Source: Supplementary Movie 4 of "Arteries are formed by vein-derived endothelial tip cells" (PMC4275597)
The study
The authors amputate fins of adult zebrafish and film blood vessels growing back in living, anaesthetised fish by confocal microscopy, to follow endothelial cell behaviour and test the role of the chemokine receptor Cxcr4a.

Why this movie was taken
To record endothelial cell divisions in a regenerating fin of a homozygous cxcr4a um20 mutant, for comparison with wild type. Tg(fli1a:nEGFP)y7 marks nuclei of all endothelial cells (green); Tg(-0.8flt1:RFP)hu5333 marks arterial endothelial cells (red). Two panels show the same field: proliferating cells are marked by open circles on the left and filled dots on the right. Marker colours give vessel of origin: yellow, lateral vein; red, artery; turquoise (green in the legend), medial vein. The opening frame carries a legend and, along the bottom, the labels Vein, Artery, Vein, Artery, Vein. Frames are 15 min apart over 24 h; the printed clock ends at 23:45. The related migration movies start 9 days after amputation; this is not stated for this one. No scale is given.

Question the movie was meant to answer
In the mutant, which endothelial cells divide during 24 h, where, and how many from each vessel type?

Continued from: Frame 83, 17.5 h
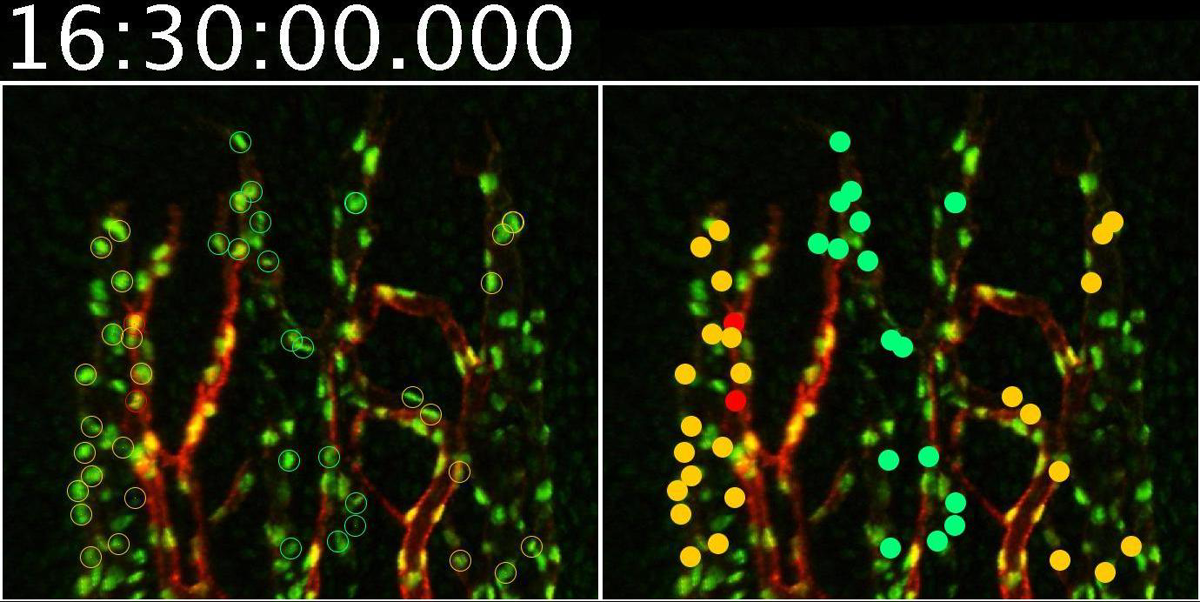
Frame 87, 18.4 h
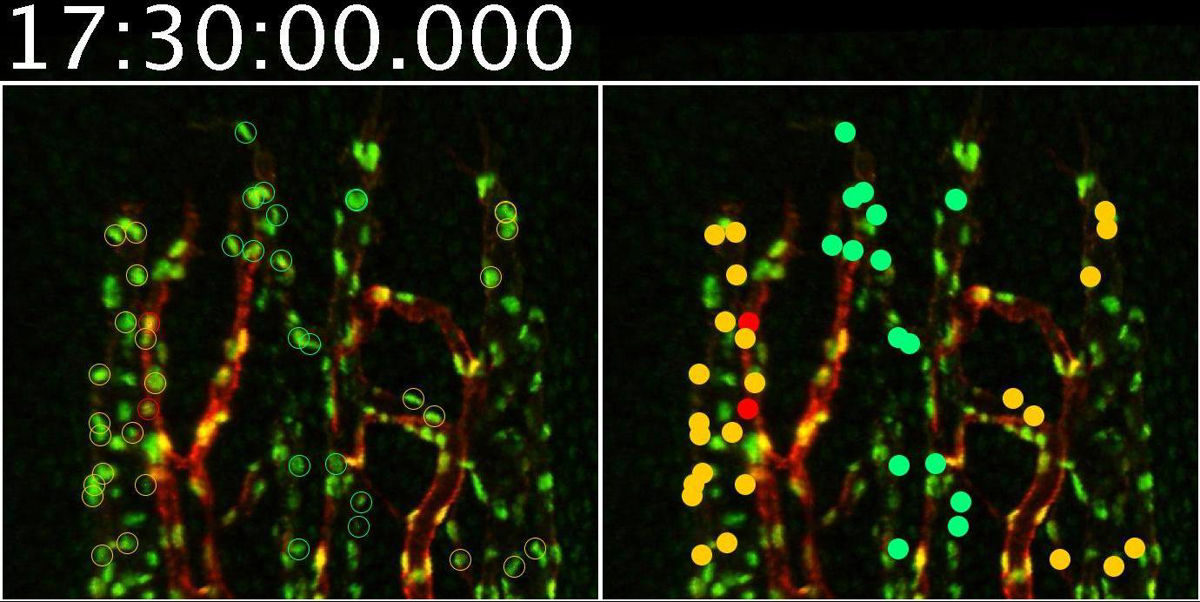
The mutant vascular bed is now reshaping a connection in the central loop. Between 16:45 and 17:00 the cross-branch's corner, where the thin lower limb arrives, becomes an RFP-bright step against the medial vein, while the limb fades to its faintest at about 17:15. A faint strand still spans part of it at 17:30, so its link is weakened rather than clearly cut. A cell shifting its contacts from the limb to the vein, an early stage of pruning, would explain this, although flow is not visible and focus may contribute.

No new division is marked. Lateral-vein marks fall to 24 and medial-vein marks to 15, as one on the right artery and one in the proximal medial vein stop being tracked; death is not shown. In the left lateral vein, trailing cells climb and bunch behind their neighbours, again convergence rather than division.

The left crest's leader advances while its followers lag, lengthening the sprout. The right sprout also advances, and the central sprout's leading nuclei crowd together. No lasting anastomosis appears.

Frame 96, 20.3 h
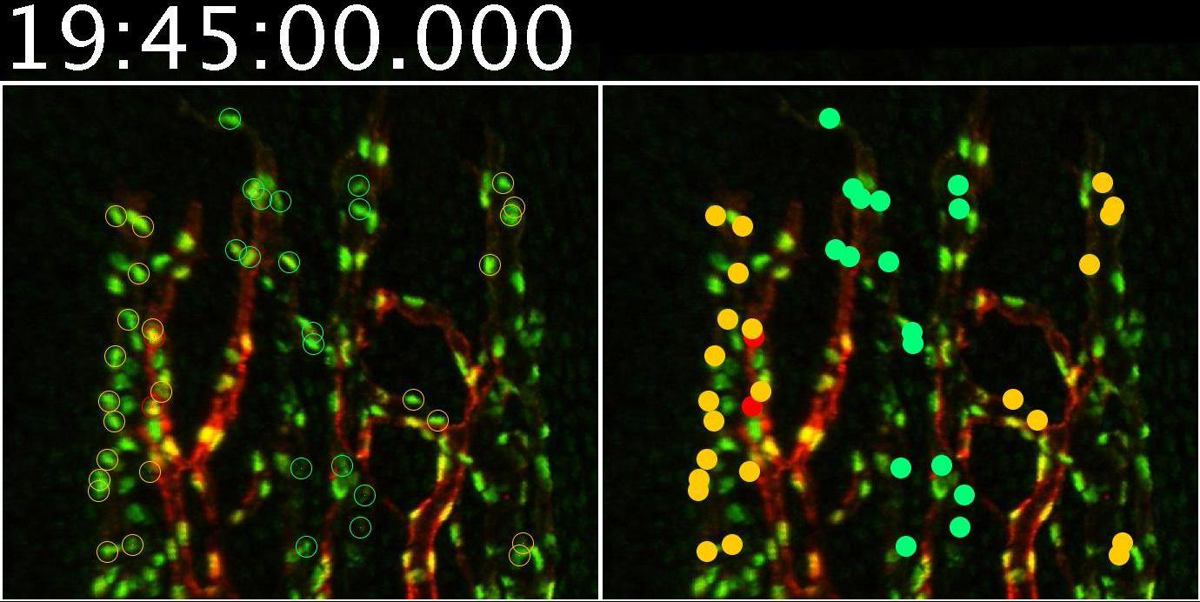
The mutant endothelium resumes dividing at its front, now inside two sprouts. Between 19:00 and 19:30, the medial-vein-derived follower in the central sprout and the leading marked lateral-vein-derived cell in the right sprout each yield two. Both pairs then separate: the central sisters along the sprout, while one right-hand sister drops back to its neighbour. Migrating vein-derived cells can therefore still cycle without Cxcr4a, supplying sprouts from within. Medial-vein marks reach 16; lateral-vein marks net 23, because one cell near the left branch and one on the right artery stop being tracked. The two remaining marked cells in the proximal right vein merely converge.

Remodelling also continues: between 18:30 and 18:45, the cross-branch's RFP-bright foot loses contact with the medial vein and then shortens to a stub, probably retracting, while the thin lower limb remains only a faint strand. The RFP-positive loop thins too, perhaps from reduced flow, though a focus change is possible.

The left crest's leader advances and veers outward behind a longer process. In the left branch, a lateral-vein-derived cell overtakes the upper artery-derived one.

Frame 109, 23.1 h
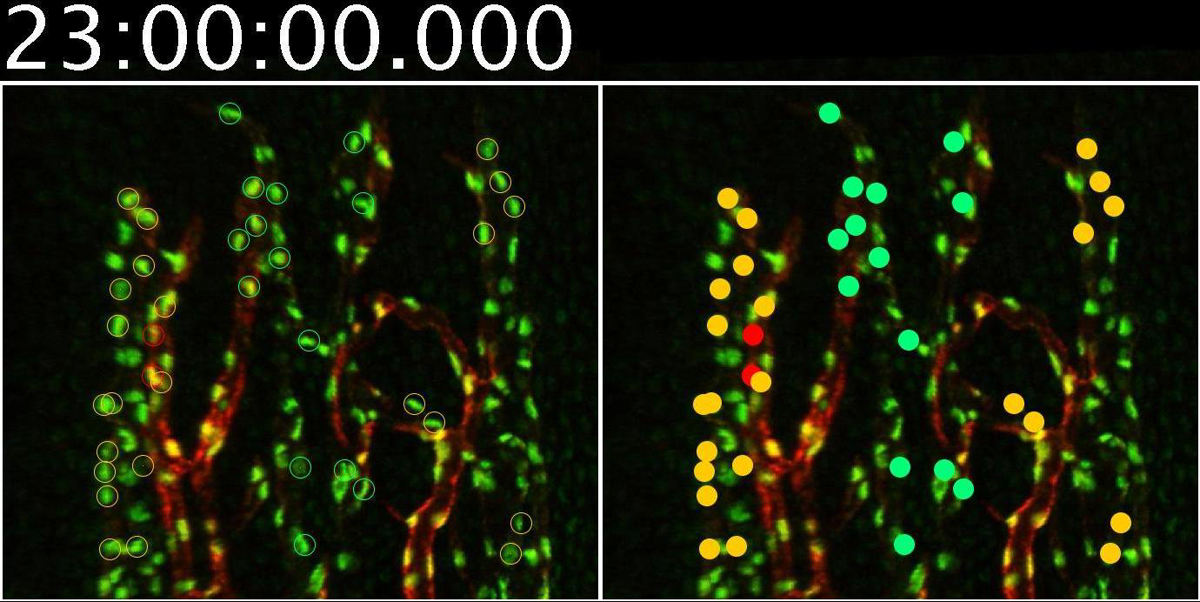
The mutant endothelium has returned to rearrangement, with no new marked division over 3 h 15 min. Lateral-vein marks hold at 23 and artery-derived at two, while medial-vein marks fall to 14. Both losses follow cells drawing close together well behind the front, so overlap or failed tracking is likelier than death.

The central and right sprouts convert their recent divisions into length. One central sister climbs to the leading nuclei while the other stays behind, and the right-hand cells string into a file. The left branch's leading venous cells also advance, but the left crest's leader nearly stops.

Behind that leader, one medial-vein-derived cell moves toward the fin base along the RFP-positive arterial limb. Venous cells may therefore populate an artery against the direction of outgrowth without Cxcr4a.

The central loop's connections stay unsettled. At 21:00–21:45 the cross-branch's foot broadens and reaches back toward the medial vein, so its earlier detachment was not final. From about 22:00 a thin RFP-positive process descends from the loop's tip toward the medial-vein side, perhaps seeking a new contact, but no continuous link forms by 23:00.

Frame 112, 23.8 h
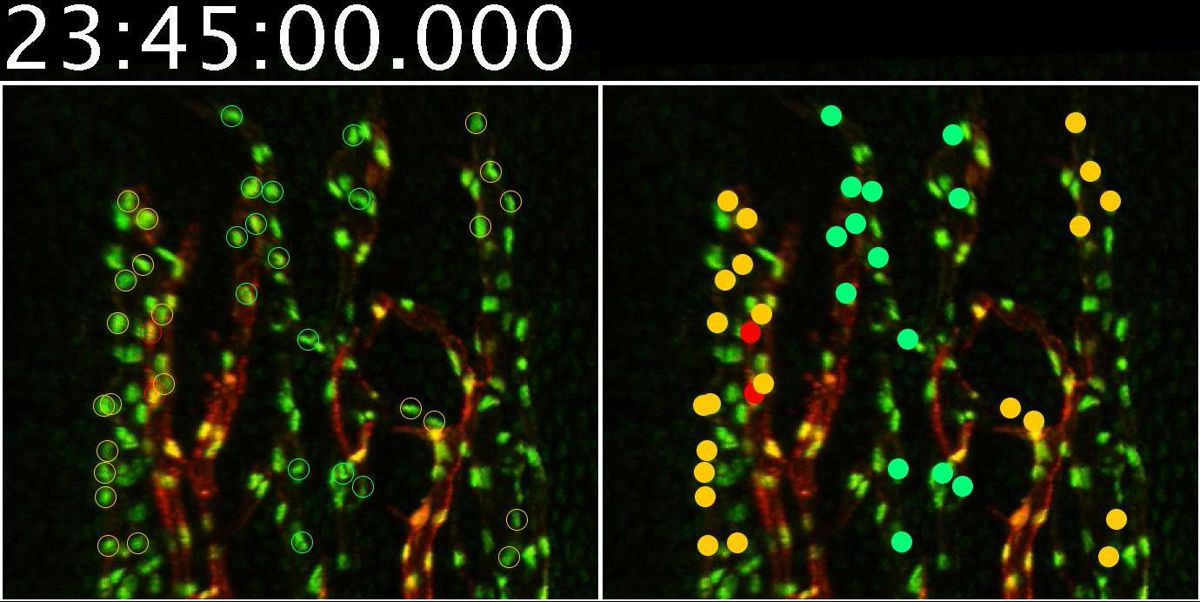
The mutant endothelium ends the movie migrating and reshaping, with no new marked division. Medial-vein marks stay at 14 and artery-derived at two; lateral-vein marks fall to 22 as a faint nucleus beside the left artery stops being tracked, probably from focus or overlap.

The right sprout is fastest: its lateral-vein-derived leader moves well ahead of its followers. The lower artery-derived cell slips toward the fin base, as does the medial-vein-derived cell on the left arterial limb, more slowly.

Lower on that limb, short RFP-positive spikes appear by 23:30, facing the left branch. They are probably protrusions or retraction fibres from a cell changing shape. By 23:30 the central loop's medial limb meets the cross-branch's foot, perhaps making a new connection, while the thin process from the loop's tip stays patchy and unconnected.

Across 24 h, proliferation without Cxcr4a is overwhelmingly venous, with one visible artery-derived division. Comparing its rate needs wild type.

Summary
Veins act as the main source of new endothelial cells in this regenerating fin: vein-derived cells divide, migrate distally and enter RFP-positive vessels or lead sprouts, while the main arterial loops largely hold their position. All of this can occur without Cxcr4a. By the printed clock, most divisions fall before 6:30, and sisters often separate, one advancing while the other stays behind. After a division inside the left RFP-positive branch by 7:00, rearrangement dominates: cells overtake, reverse, overlap or converge while sprouts extend. Division returns in a climbing cell at the left crest at about 13:15, and inside the central and right sprouts between 19:00 and 19:30; the new cells then spread along these vessels. Meanwhile the central loop is remodelled: its lower limb thins to a faint, intermittent strand, the cross-branch loses the medial vein at 18:30–18:45 but reaches back toward it from 21:00, and the loop's medial limb meets it by 23:30. By 23:45 the sprouts reach well beyond the loops, with no lasting anastomosis on the left.

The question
The movie answers this well for the marked cells. The open circles show about 15 divisions from lateral veins (eight on the left, seven on the right), at least eight from the medial vein and one from an artery, the last by 0:30 in the left branch. Each divides once and no daughter divides again; about 20 of these 24 divisions fall by 6:30. Visible marks go from 15, nine and one to 22, 14 and two, fewer than doubled because cells leave the field or stop being tracked. Venous divisions occur in vein trunks, the returning limb of the left loop, the crest, an RFP-positive branch and two sprouts. The frames at 0:00, 6:30 and 19:30 show this best. These are minimum estimates, and origin relies on the authors. The companion wild-type proliferation movie is also mostly venous, but two movies cannot establish Cxcr4a's effect on rate.

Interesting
First, most marked divisions fall before 6:30. In the companion wild-type movie, visible marks likewise rise from about 39 to 66 in the first 6 h and only to about 74 by the end, so the pattern is probably not caused by losing Cxcr4a. Cycling suppressed by anaesthesia and light, a partly synchronous cohort, or tracking that favours cells present at the start could explain it. Test with EdU pulses in unimaged fish and FUCCI imaging begun at different times.

Second, some cells move toward the fin base: from about 20:00 a medial-vein-derived cell travels down the left arterial limb, and the lower artery-derived cell slips the same way. In the companion wild-type migration movie many vein-derived cells turn back and run down the arteries, whereas the mutant's tracks stay mostly straight and distal. Cxcr4a may therefore matter more for this turn than for division. In zebrafish embryos, endothelial cells migrate against flow in venous but not arterial intersegmental vessels [PMC6294260]; flow and arterial fate are not shown here. Test by combining flow imaging with polarity markers and photoconverted venous cells in several mutant and wild-type fins.

Third, connections in the central loop weaken while sprouts grow nearby. The lower limb's RFP falls to about a third by 11:15 and never recovers, while the artery trunk stays bright. This is probably pruning by endothelial retraction, perhaps after reduced flow, but the strand's flicker and the foot's return show that contacts can reverse or leave focus. Test with three-dimensional stacks, junction reporters and angiography, altering flow locally.

